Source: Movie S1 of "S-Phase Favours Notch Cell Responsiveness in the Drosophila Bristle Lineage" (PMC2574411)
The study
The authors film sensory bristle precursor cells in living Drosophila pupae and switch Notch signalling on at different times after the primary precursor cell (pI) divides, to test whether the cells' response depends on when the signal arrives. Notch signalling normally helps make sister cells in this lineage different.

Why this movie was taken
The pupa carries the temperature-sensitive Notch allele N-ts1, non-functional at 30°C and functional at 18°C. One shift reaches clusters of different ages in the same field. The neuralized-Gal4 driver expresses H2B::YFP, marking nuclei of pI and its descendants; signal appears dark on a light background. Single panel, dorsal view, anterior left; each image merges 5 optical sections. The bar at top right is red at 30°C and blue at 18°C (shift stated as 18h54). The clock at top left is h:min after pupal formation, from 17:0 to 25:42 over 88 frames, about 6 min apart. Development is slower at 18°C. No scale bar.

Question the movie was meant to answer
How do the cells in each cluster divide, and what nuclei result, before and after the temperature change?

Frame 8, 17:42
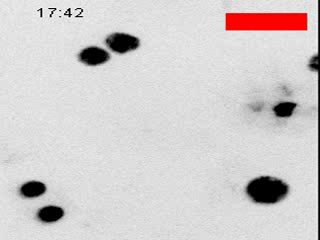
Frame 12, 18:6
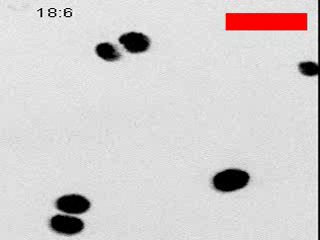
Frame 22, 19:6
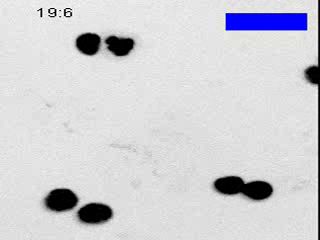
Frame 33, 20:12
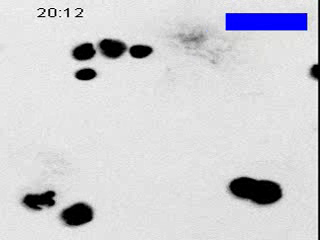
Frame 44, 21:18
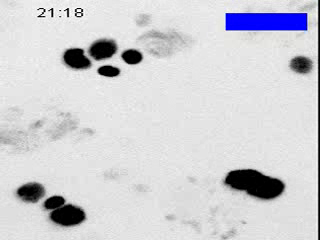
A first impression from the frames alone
The longer sister interval in the middle cluster is confined to the posterior, Notch-receiving branch. Seen: the posterior sister divides about 1 h 40 min after its anterior sister in the middle cluster (20:24 to 22:06), but about 55 min after in the youngest (22:00 to 22:54). The anterior branch runs at nearly the same pace in both: pIIb-like to pIIIb-like division takes about 3 h in the middle cluster (20:24 to about 23:24, partly cut off) and about 3 h 6 min in the youngest (22:00 to 25:6). Both intervals lie wholly at 18°C. The middle posterior sister also takes slightly longer from birth than the youngest one, despite spending more of its life at the faster temperature. Inference: general slowing by cold does not explain this. Notch arriving later may hold back or partly reset a cell already advancing on a pIIb-like schedule, so the cost of rescue could grow with age.

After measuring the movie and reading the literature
Late Notch rescue may delay cell division
In one fly pupa, two of two bristle clusters that regained Notch late showed a 93 to 101 minute gap between sister divisions, against 51 and about 60 minutes in two early ones, but nothing yet shows that late Notch is the cause.

The test that would decide the cause, N+ clusters given the same temperature shift, does not exist in this material. Nor do an untreated 18°C series, an S-phase marker or a Notch reporter. What follows is therefore a timing contrast with an open cause.

In the fly bristle lineage the posterior daughter of the precursor receives Notch and divides once, after its anterior sister. Here Notch was off at 30°C and came back at 18°C when clusters had different ages. The reader claimed a longer wait between sister divisions in the older rescued cluster, confined to the posterior branch.

The longer wait is seen. In the middle cluster the sisters divide at 20:18-20:24 and 22:00-22:06; in the youngest at about 22:00 and 22:48-22:54. The intervals are 101 and 51 min. An unused cluster at the right edge, about 65 min old at the shift, gives 93 min, and still panels of an early cluster in Fig S3 give about 60 min. That is 2 of 2 late rescued clusters long and 2 of 2 early ones short; with so few, permutation p cannot fall below 1/6. In the one unrescued cluster the posterior cell divides first.

'Confined to the posterior' is not shown. Raw anterior times fall from 207 to 168 min while posterior times rise only from 258 to 269 min. The posterior looks selectively slow only if warm time is scaled by about 1.64, a factor fitted to the same cells. At 2 or more, which is plausible, the anterior cells of the late clusters look slowed too.

Which interval is normal is also unsettled. Fig 1A implies about 52 min at 18°C, making the late clusters long. Movie S2 has a 54 min gap at 25°C, equivalent to about 108 min at 18°C, making the early ones short; heat shock disturbs it.

Late Notch delaying the posterior cell is possible, about 30%. Selection is nearly as likely: the paper finds few cells rescued this late, and delaying S phase lengthens the receptive window, so those rescued may have been slow already. Nuclear size before the shift does not separate these. A different response to warmth, and chance, remain.

The nearest paper opened is the source. It scores fate, not this interval, in the passages and figures read. What is left as new is a contrast between two late and two early clusters. G2 extension or resetting is untested.

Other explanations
1. Selection (about 28%). Posterior cells that were slow anyway, with long S phase, stay receptive and are the ones rescued late. For: Fig 2C bars, read by eye, give about 17% normal lineages at 60-75 min and about 6% at 75-90 min; two late rescues in one field would be about 1% if independent. Delaying S phase with Dacapo widens the response window. Against, weakly: posterior/anterior nuclear area before the shift is alike in the middle (1.07) and youngest (1.10) clusters, but area does not report S phase.

2. Different temperature response of the two cell types (about 20%). The anterior cell is sped up at 30°C and the posterior is not. For: anterior times fall with time at 30°C while posterior times are nearly flat. Against: in the one unrescued cluster the posterior keeps up with, and slightly leads, its sister; with Notch off the two should be alike.

3. Ordinary variation, position, or residual Notch activity at 30°C (about 20%). For: n = 2 against 2; pIIIb cycles vary by about 20 min; two late rescues are unexpected. In Movie S2, posterior cells took about 3h36 and 3h06. Against: the groups do not overlap.

4. Wrong fate or tracking error (about 2%). The extra cluster is clear. In the middle cluster only one posterior daughter can be followed to the end, and no stain identifies either late cluster.

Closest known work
- PMC2574411 (source; opened) is nearest. Same: N-ts1 shifts at different ages, and pIIa with a longer G2 in Fig 1A. Differs: scores fate, not the division time of late-rescued cells. Left as new: only the age-linked sister interval (2 late against 2 early clusters).
- PMC2715135 (opened, passages). Same: pIIb divides before pIIa. Differs: extra divisions of terminal cells after Cyclin E.
- PMC4958321 (opened, passages). Same: Notch alters division timing in the notum, which the authors place downstream of Cdc25. Differs: epithelial cells, and more Notch gives earlier division, the opposite direction.
- PMC1436016 (abstract only, not opened). Notch lowers String/Cdc25 in follicle cells: a possible mechanism elsewhere.

Nine searches of titles and abstracts found no such report. The lineage's original cell-cycle study (the paper's ref 19) was not found in the searchable set, so absence is weakly supported.

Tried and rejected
- Full reset at the shift: posterior divisions fall 3h09, 3h27 and 3h57 after it (middle, extra, youngest), not at a fixed time.
- Blank frames 4-7 as the cause: they blur the middle cluster's birth, not its sister interval.
- Uniform slowing by cold after the shift: clusters share the field, and the whole sister interval is at 18°C.
- Reader's pIIb-to-pIIIb control: a later cycle, wholly at 18°C.
- Fitted temperature factor 1.64 as proof of a posterior-only effect: fails at factors of 2 or more.
- Movie S2 as a normal control: heat shock delays development; its 54 min gap at 25°C is reported as contrary evidence.
- Nuclear area before the shift as a test of selection: no difference, uninformative about S phase.

